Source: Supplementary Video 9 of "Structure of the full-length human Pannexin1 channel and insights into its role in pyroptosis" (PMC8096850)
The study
The authors determine the structure of human Pannexin1 (PANX1), a large-pore membrane channel, and use macrophages derived from the human THP-1 monocytic line to test what the channel does when the cells meet immune stimuli.

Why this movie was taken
It is one of three movies (S7-9) of macrophages carrying PANX1 shRNA-2, one of two shRNAs used to knock PANX1 down; companion movies show scrambled-shRNA controls (S1-3) and shRNA-1 (S4-6). Cells were differentiated with PMA and given opsonised pHrodo red E. coli bioparticles, a dye that fluoresces more brightly in acidic compartments. Whether the TLR agonist R848 was also added here is not stated. Single panel: grey transmitted-light (phase-contrast) image with the red channel overlaid, IncuCyte S3, 10x objective. Imaging began 10 h after phagocytosis, with images stated as hourly for 3 days; the printed clock runs from 0d 0h 0m to 2d 23h 30m. Playback is 3 frames per second. No scale bar is visible in the frames supplied.

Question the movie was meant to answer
What happens over three days to the shape, contents and survival of PANX1-knockdown macrophages given bacterial particles?

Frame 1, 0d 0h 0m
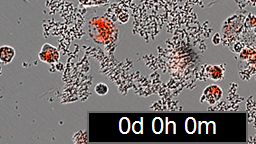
These are THP-1 monocytes that PMA has turned into adherent macrophages, with PANX1 reduced by shRNA-2. Macrophages bind opsonised bacteria through Fc or complement receptors, engulf them, and acidify the phagosome with the V-ATPase as it fuses with lysosomes. pHrodo brightens in that acid, so its signal reports particles in acidified compartments rather than particles merely nearby. PANX1 normally forms a large plasma-membrane pore that passes ATP and other small molecules. In other cells, caspase cleavage of its tail opens it during apoptosis, and it has been linked to inflammasome signalling. The experiment asks how macrophages with less of this channel handle a bacterial load and whether they survive it.

Ten hours after phagocytosis, uptake and acidification are already well under way: several rounded cells are packed with pHrodo-bright clumps, and one larger cell is filled except for an eccentric dim area, possibly its nucleus. Loading is uneven, since one compact round cell has almost no signal. The granular mats between cells are mostly dim, which fits uningested bioparticles at neutral pH, though thin cells could lie among them. The weaker, blurred glow over one mat may come from a cell beneath or above it. Roundness alone does not show that these cells are dying, and without the control movies none of this can be assigned to PANX1 loss.

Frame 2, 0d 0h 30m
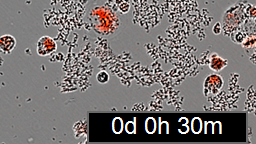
The macrophages keep moving their cargo and reshaping over this half hour, with no clear sign of death or wholesale clearance. In the large cell, the pHrodo-bright compartments now form a sharper crescent around the dim area, which fits phagolysosomes being carried along microtubules around a nucleus, though a turn of the cell would look similar. The loaded cell to its left loses its pointed edge and becomes rounder while its cargo regroups to one side. Another, near the right-hand mats, has small projections at its margin, probably ruffles or short protrusions. The particles that touched the large cell's lower edge are gone from there, either engulfed or dislodged.

The blurred glow has vanished while the mat at that site remains. That favours a loosely attached or floating cell above it, now drifted away, over acidification within the mat. The other mats stay dim and mostly keep their outlines, so most of this material is not being acidified on this timescale.

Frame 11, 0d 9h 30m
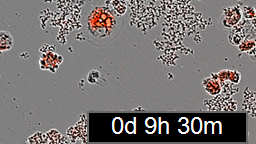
The loaded macrophages keep their acidified cargo and consolidate it. In the large cell, one to three pHrodo-bright compartments become bigger, rounded vacuoles, the first visible from about 2h 30m, probably through phagolysosome fusion or swelling. A thin skirt around it suggests a spread lamella, and the dim area now shows a small dark spot, as a nucleus with a nucleolus would. The two loaded cells at right touch by 2h 30m and stay together, the upper one stretching out; adhesion is clear, engulfment or fusion is not.

The central mat disappears between 1h 30m and 2h 30m, apart from a curled piece hanging on the left-hand loaded cell, which is shed by 3h 30m. No nearby cell gains a matching load, so loosely bound particles probably detached rather than being eaten. The left-hand cell keeps a small dim cluster on its margin, and from about 5h 30m smooth dark knobs form elsewhere around it. The cluster is probably bound particles; the knobs look more like blebs or ruffles.

The first hints of injury appear. The unloaded compact cell becomes lobed by 5h 30m, then carries a smooth, pale extension that persists, perhaps a membrane balloon of dying cells, though a lamellipodium is possible. The broad, faintly loaded upper-right cell contracts late. None of these proves death.

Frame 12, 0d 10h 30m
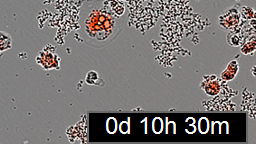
The loaded macrophages are still motile and reshaping while holding their acidified cargo, so the cells that move here are probably alive. The clearest case is the joined pair at right: the upper cell, which arched over its neighbour, has straightened and swung outward, now touching it only at one end. It remains separate with its pHrodo signal intact, which argues against completed engulfment or fusion and fits actin-driven crawling, with adhesion at the contact.

The left-hand loaded cell has lost several of its marginal knobs and has a smoother lower edge. Blebs that retracted, or bound particles drawn in or shed, would both do this; irreversible fragmentation is less likely. The large cell keeps its bright vacuoles and spread skirt, so its phagolysosomes remain acidic. The unloaded cell keeps its pale extension without further collapse.

At the lower left edge, a faintly pHrodo-positive lobed cluster has disappeared within the hour, either detached or moved out of view. The remaining mats stay dim.

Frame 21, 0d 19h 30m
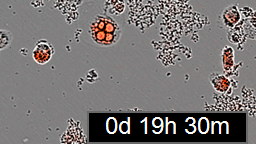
The large macrophage gathers its cargo into a few giant acidic phagolysosomes. Three prominent round vacuoles at 10h 30m become four by 13h 30m, and these grow as the smaller pHrodo-bright compartments around them dwindle; the largest roughly triples its outline area between 10h 30m and 15h 30m. Fusion of small compartments into the large ones, probably with osmotic swelling, would do this. Their even glow suggests that particles have broken down and released soluble dye, though resolution limits that reading.

The left-hand loaded cell becomes smooth and round by 12h 30m. Its marginal knobs vanish while the dim cluster, already present beside them, stays and then travels around the margin. The knobs were therefore probably reversible blebs or ruffles, and the cluster is bound particles carried on the moving surface. By 19h 30m the cluster is flattened against the margin and the cell has a dim cap opposite its bright cargo.

The unloaded cell loses its pale extension between 11h 30m and 15h 30m and stays a small, lobed remnant, strengthening the case for death.

The right-hand pair separates by 13h 30m and rejoins at 16h 30m beside a particle clump, so their adhesion is reversible. Both remain acidic and motile.

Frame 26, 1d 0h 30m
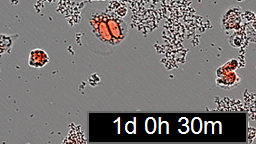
The large macrophage continues to fuse its acidic phagolysosomes pairwise. Its four round vacuoles become three by 21h 30m, when the left two join, and two long parallel ones by 1d 0h 30m, after the right pair merges. They keep their pHrodo signal, so fusion is occurring without obvious loss of acid. Their elongated shape suggests squeezing by each other or the cytoskeleton. The cell's thin lamella is also broader, showing that this heavily loaded cell can still spread.

The left-hand cell carries its bound particle cluster to one side at 20h 30m and is still collecting bacteria: at 21h 30m it extends against a small clump that had lain on the substrate for many hours, and by 22h 30m that clump is gone and the cluster on the cell looks longer. By 1d 0h 30m the cluster has gone too, with no clump left nearby. Capture and uptake would explain this, but no separate event of acidification is seen.

The right-hand pair is apart at 21h 30m, touches by 22h 30m, then packs closely; a visible boundary argues against fusion. The upper-right cell spreads while its signal weakens, perhaps through thinning rather than lost acidity. The unloaded remnant stays inert.

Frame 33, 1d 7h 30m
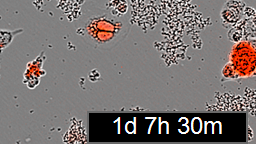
A far more heavily loaded macrophage, or a tight cluster of them, enters from the right between 5h 30m and 6h 30m and reaches the joined pair by 7h 30m. Its pHrodo signal is the strongest in view, indicating many acidified particles. Crawling is plausible, but a loosely attached mass could also drift in. One member of the pair remains distinct at its edge; the other is no longer separately visible and may be covered, engulfed or fused. Just beforehand, the pair had compacted into almost one outline, then reappeared as two round cells, confirming that they had not fused.

The left-hand cell loses its stable round shape, forming pale lobes, compacting by 5h 30m, then elongating with a thin process and marginal knobs. Recovery and displacement favour renewed motility, though blebbing from stress remains possible.

The large macrophage's two giant vacuoles turn from upright to nearly horizontal without merging, so fusion has paused while they stay acidic. The unloaded remnant is unchanged.

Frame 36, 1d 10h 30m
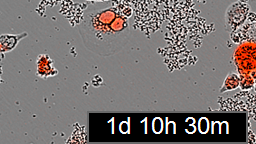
The large macrophage is alive and polarising: its thin lamella spreads widely to one side while its acidic compartments gather at the opposite edge, beside a small round neighbour. The two giant phagolysosomes rotate and round up without merging, probably as squeezing eases. A dim particle clump that lay outside its cargo travels to just beneath it, independently of fixed debris. Transport on the cell surface, as actin flow drags bound cargo inward, would explain this; it remains unacidified, so ingestion is unproven.

At right, two loaded cells are distinct again beneath the strongly pHrodo-bright mass from 8h 30m, and one extends a pointed process. The missing pair member was therefore probably covered, not engulfed or fused, though a different cell could have arrived.

The left-hand cell withdraws its thin process, shows rounded knobs until 9h 30m, then compacts around bright cargo. Displacement suggests motility; stress blebbing remains possible. The upper-right cell spreads again as its signal weakens, consistent with thinning. The unloaded remnant stays inert.

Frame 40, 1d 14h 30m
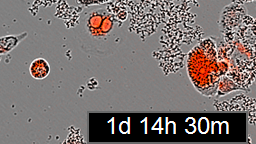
The strongly pHrodo-bright mass proves to be a living, adherent giant macrophage that crawls. It rounds up at 11h 30m with a neck to the smaller loaded cells, then advances between the mats and by 13h 30m pushes out a thin, particle-free skirt, probably actin-driven lamella. Directed spreading makes passive drift unlikely. Its cargo stays acidic and seems to radiate from a focus, perhaps the microtubule-organising centre. One small loaded cell remains discernible at its rear; the other spreads into a triangle beneath, so engulfment is not shown. A second broad macrophage appears behind the giant at the right edge from about 12h 30m, its acidic compartments around a clear centre; the faintly loaded upper-right cell is still in place above it.

The left-hand cell throws out large rounded lobes at 13h 30m, then within the hour becomes a smooth sphere with a bright phase rim and intact cargo. It did not fragment as apoptotic cells often do, but whether this rounding is recovery from blebbing or the start of decline cannot be told yet.

The large macrophage keeps a broad, faint lamella while its two giant vacuoles lose roughly a third of their outline area after 12h 30m without merging, perhaps losing fluid or membrane. The unacidified clump beneath them moves out to one side and shrinks, so bulk ingestion is not shown. The unloaded remnant is unchanged.

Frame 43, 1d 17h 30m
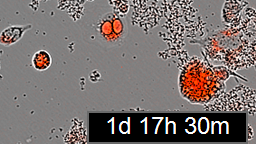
The giant macrophage crawls away from the broad newcomer behind it, opening a cell-free gap between them by 17h 30m. It still spreads a lamella along its lower margin at 15h 30m, then withdraws it, becomes cone-shaped and rounds up. Straight, stiff-looking processes appear on its trailing side, the first from the small loaded cell there. Retraction fibres held under tension by residual adhesions would explain them, though they could be actively extended protrusions. Its pHrodo signal stays strong, so this movement does not disrupt phagosome acidity.

One small loaded cell stays attached at the rear; the second is distinct until 15h 30m, then lost from view, so covering, uptake or fusion all remain possible. The broad newcomer spreads with acidic compartments ringing a clear central area, probably nuclear, and extends a process into the gap. Above it, the original upper-right cell draws in and rounds up.

The two-vacuole macrophage creeps into the area its thin lamella had covered, as a cell following its own leading edge would; its vacuoles remain separate. The left-hand cell, which had wandered over its own width in earlier hours, has not shifted for three hours. It stays round and loaded without renewed blebbing: motility has stopped, which fits decline but does not establish death.

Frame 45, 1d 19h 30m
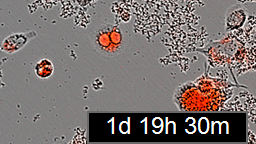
The giant macrophage pulls clear of the mat above it and respreads. Its pHrodo-bright compartments stay concentrated centrally while its free side broadens into a particle-studded margin with little acidic signal. Renewed actin-driven spreading would produce this; the dark margin particles may be bound or ingested but not acidified. The clock hides its lower edge.

A rounded, pHrodo-positive body begins to stand out on its upper side at 18h 30m and has a distinct boundary by 19h 30m. This is probably a small loaded cell that had been covered, which would argue against complete uptake or fusion, although a lobe of the giant cell is possible. Thin, straight processes now bridge the gap to the broad newcomer, suggesting adhesive tethers under tension; cytoplasmic continuity is unproven.

The left-hand cell stays round while its cargo regroups into coarser clumps around pale areas, so its contents are reorganising, whether actively or through deterioration. The two-vacuole cell shifts slightly beyond the whole-field drift, its vacuoles acidic and separate.

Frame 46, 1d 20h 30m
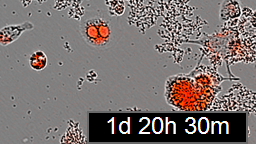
The giant macrophage and its small companion pull apart into two clearer outlines while staying in contact. The rounded pHrodo-positive body keeps its own boundary and the cleft beside it deepens. This favours a distinct cell over a lobe and argues further against completed uptake or fusion, although overlap still hides part of the contact. The giant cell pushes its particle-studded margin slightly further into open space with its acidic cargo still central, fitting slow spreading.

One of the straight processes reaching the broad newcomer is now slanted. Its lower end lies among the particle-covered bodies at the giant's rear, where overlap leaves its owner uncertain. A tensioned tether dragged by the moving cells would explain the tilt. The newcomer lengthens another process along the mat, and its acidic compartments regroup into patches, so it is actively remodelling.

The two-vacuole macrophage moves well beyond the field drift toward the left-hand cells, still carrying two separate acidic vacuoles. Such a load therefore does not prevent crawling. The left-hand round cell and the unloaded remnant move only with the field; the round cell keeps its clumped cargo, leaving its viability unresolved.

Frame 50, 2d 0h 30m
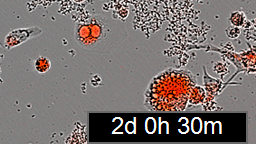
The giant macrophage crawls into open space, about half its diameter beyond the field drift, and gradually draws a cluster apart. Its small acidic companion stays attached behind, now with a complete boundary. Farther back, a weakly pHrodo-positive, spiky cell separates and proves to own the slanted process, which has lost its upper attachment by 21h 30m and persists as a free spike. This may be the triangular cell lost from view earlier, which would argue against its uptake or fusion. Another slanted strand still joins it to the broad newcomer. Larger round compartments appear inside the giant, probably through phagolysosome fusion or swelling.

The newcomer loses its broad, clear centre by 22h 30m, then retracts into a tapered body with concentrated pHrodo signal, supporting thinning as the cause of its earlier dimness. The mat beside the giant disappears progressively, probably detached or displaced, though some uptake is possible.

The two-vacuole cell crawls onward while a wide lamella spreads on its opposite side; its vacuoles remain separate. The left-hand round cell shrinks slightly as its pale areas close, so it is compacting without moving, with viability still unresolved.

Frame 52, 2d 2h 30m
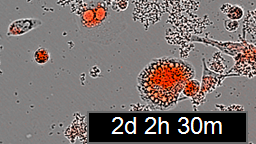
The giant macrophage is sorting its contents into two zones. Larger rounded compartments with weaker pHrodo signal now ring almost its whole margin, while small, strongly acidic ones fill the centre. Peripheral swelling or fusion with dye dilution would do this, though some could be lipid droplets under overlapping fluorescence. Its lower edge is now in view, intact and bordered by a thin lamella. It creeps slightly into open space, and its small companion follows as a compact, separate cell, so adhesion persists without uptake.

The broad newcomer widens again: its process along the mat thickens and gains pHrodo signal as cytoplasm and cargo probably flow into it. Its slanted link to the spiky cell shortens as the newcomer's particle-covered margin approaches, and is partly hidden at 2h 30m, so release is not shown.

The two-vacuole cell's cargo moves to the mat while its far lamellar edge stays anchored to the substrate, so the cell is stretching rather than fully translocating. The left-hand round cell and the unloaded remnant are essentially unchanged; the round cell's internal pattern now looks as fixed as the remnant's.

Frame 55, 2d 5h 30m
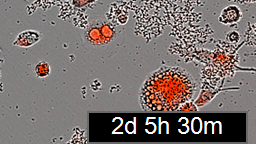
The broad newcomer crawls along the mat by moving its body into the process it had extended. Its acidic cargo gathers there beyond the field drift, while thin, straight processes run out from its other side. Actomyosin contraction pulling the rear off residual adhesions would leave such strands, though they could also be newly extended; the forward shift supports flow into the process. Its slanted link to the spiky cell is still seen at 4h 30m.

The two-vacuole cell swings back off the mat into the area of its broad lamella, as expected if the far edge was anchored and the cell contracted toward it. Its vacuoles still do not merge.

The giant macrophage rounds up and extends a particle-studded lamella toward the mats, while keeping its acidic core. Its companion slides around its margin, still distinct. The spiky cell tapers toward them, and its upward spike is no longer distinct by 5h 30m, either retracted or covered by particles.

The original upper-right cell, now rounded, flattens as its weak pHrodo signal fades; thinning or lost acidity could explain this. The left-hand round cell stays inert, its viability unresolved.

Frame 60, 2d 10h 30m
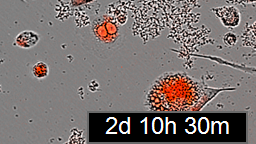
The broad newcomer reverses direction and crawls out of view. Its straight right-hand process thickens from 6h 30m, and its acidic body and many dim mat particles follow by 9h 30m, so that process served as a route for movement. The particles probably stay bound to its surface, so their disappearance here is transport rather than acidification. Behind it a long, cargo-poor tail stays stretched with its tip at a mat fragment, as expected when the rear adhesion, to the fragment or to the substrate beneath, outlasts forward pulling.

Removing those particles exposes the spiky cell, whose upward spike is visible again at 8h 30m; it was covered earlier or has regrown. The spike is lost by 10h 30m as the cell flattens against the giant, which creeps toward it with its two-zone cargo intact. The giant's companion passes behind the clock, so its fate is unknown.

The two-vacuole cell returns to the mat and respreads a broad lamella; its vacuoles press together but keep a dividing boundary. The rounded upper-right cell pushes lobes in changing directions, indicating that it is alive. The left-hand round cell shows no movement or internal rearrangement, which increasingly favours death.

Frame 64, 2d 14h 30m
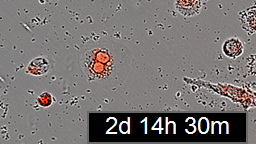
An external disturbance, not phagocytosis, disperses the bacterial mats. Between 11h 30m and 12h 30m they break into scattered particles while the whole field jumps. The scrambled and shRNA-1 companion movies show the same jump and dispersal at the same clock time, so the plate was probably handled, or its medium disturbed, for all wells. No visible cell gains matching pHrodo signal. The mats were thus mainly loose aggregates, not hidden sheets of cells. Two small round cells, beside the two-vacuole macrophage and below the rounded upper-right cell, also vanish, suggesting weak attachment. The left-hand round cell stays, so it is firmly attached although motionless.

The tailed macrophage survives and crawls back along its process, its acidic body re-entering view from 12h 30m. The tail outlasts the mat, so it was anchored to the substrate.

The two-vacuole cell creeps left beneath a broad lamella, its vacuoles still acidic and separate and now slightly enlarged. The spiky cell pulls in its long process and loses its taper against the giant by 11h 30m; the field jump then leaves both largely behind the clock, so uptake or fusion is unproven.

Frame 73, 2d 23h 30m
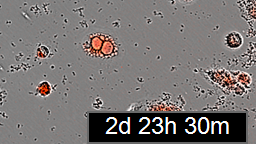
By the end of the three days, survival differs sharply between neighbouring macrophages. The partly loaded cell just above the left-hand round cell draws out a pointed process by 17h 30m and withdraws it by 19h 30m. Within the next hour it collapses to a small, sharply rounded body with less than half its former outline area, and it does not respread. Such abrupt, lasting shrinkage fits death, although detachment-driven rounding is possible; its pHrodo signal remains but does not prove viability.

The tailed macrophage releases its rear at about 18h 30m, when the tail tip curls back, and by 19h 30m has gathered into a compact, lobed mass that then changes little; two rounded bodies beside it may be lobes or adherent cells. The rounded upper-right cell respreads a thin skirt at 20h 30m, then contracts by 23h 30m. A heavily loaded cell, probably the giant, shows its upper edge beside the clock with a pale, folded margin, either a ruffle or a slack membrane. The signal in that edge is clearly weaker at 22h 30m and 23h 30m than at 19h 30m, from lost acidity or because only its thin margin is in view, so its final state is open.

The two-vacuole cell is the clearest survivor: its acidic vacuoles swing side by side yet still do not merge, while small round compartments ring them more evenly. The left-hand round cell is unchanged and probably dead.

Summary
Macrophages engulf opsonised bacteria and acidify the phagosomes, brightening pHrodo. Uptake was already advanced at 0d 0h 0m and uneven between neighbours. One large cell gathered many acidic compartments into four growing round vacuoles by 0d 13h 30m, which fused pairwise to three by 21h 30m and two by 1d 0h 30m. These stayed separate and pHrodo-positive to the end while the cell crawled and spread thin lamellae, probably driven by actin.

A giant, heavily loaded macrophage entered at about 1d 6h, followed by a second broad cell at about 1d 12h. The giant crawled, and by 2d 2h 30m held small acidic compartments centrally and larger, weaker ones peripherally. Neighbours extended processes, moved along them and pulled off their rears. Most bacterial mats never brightened; those remaining were scattered at about 2d 12h, at the same clock time as in the companion movies, so their loss was mechanical. An unloaded cell shrank to an inert remnant by 0d 15h 30m, the left-hand loaded cell stopped moving after 1d 14h 30m, and a partly loaded cell collapsed between 2d 19h 30m and 2d 20h 30m.

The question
Largely answered for these few cells. The two-vacuole cell stayed alive, motile and vacuolated for three days, and the giant for as long as it could be followed (0d 19h 30m, 1d 17h 30m, 2d 2h 30m), reorganising acidic cargo rather than clearing it. In all three scrambled-shRNA movies, the large loaded cells blebbed or froze and lost most of their signal between about 0d 7h and 0d 15h; strongly pHrodo-bright area fell below 10% of its starting value by 0d 15h 30m, against about 80% here. Large vacuolated survivors also appear in the shRNA-2 movie S7 and the shRNA-1 movie S4. The comparison supports longer survival after PANX1 knockdown, with two shRNAs, as the authors' legends state. It does not mean immortality: the remnant, the collapsed cell and the left-hand round cell, whose contents looked fixed from about 2d 0h 30m, probably died, and the giant's visible edge had dimmed by 2d 23h 30m. No death marker confirms this, fields are small, and survival cannot be quantified.

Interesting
1. Vacuole fusion stopped at two for about 47 hours although the pair stayed pressed together. They shrank after 1d 12h 30m and enlarged again after 2d 12h, following the plate disturbance, so they still exchanged fluid or membrane. Fusion may be blocked, or balanced by fission: PIKfyve inhibition makes lysosomes fewer and larger (PMC8610251), and macropinosome shrinkage needs sodium and chloride exit (PMC9203271). The arrest is clear in one cell; its cause is unknown. Test with LAMP1, Rab7 and actin imaging, and ASOR or PIKfyve perturbation.

2. The giant macrophage sorted its contents into two zones, and a cell in the shRNA-1 movie S4 shows the same pattern, so it is not peculiar to this cell. Peripheral compartments may be swollen, diluted or less acidic phagolysosomes, or lipid droplets. Test with ratiometric pH probes, a pH-insensitive bacterial label and a lipid dye.

3. Cargo load did not predict death here, whereas large loaded control cells died early. Apoptotic cells lacking PANX1 keep making ATP for longer (PMC7556867), so knockdown may delay energy collapse after damage; reduced ATP signalling or inflammasome activity could also protect. Confidence is low. Test by tracking many cells with caspase, ATP and membrane-integrity reporters in control and knockdown lines.

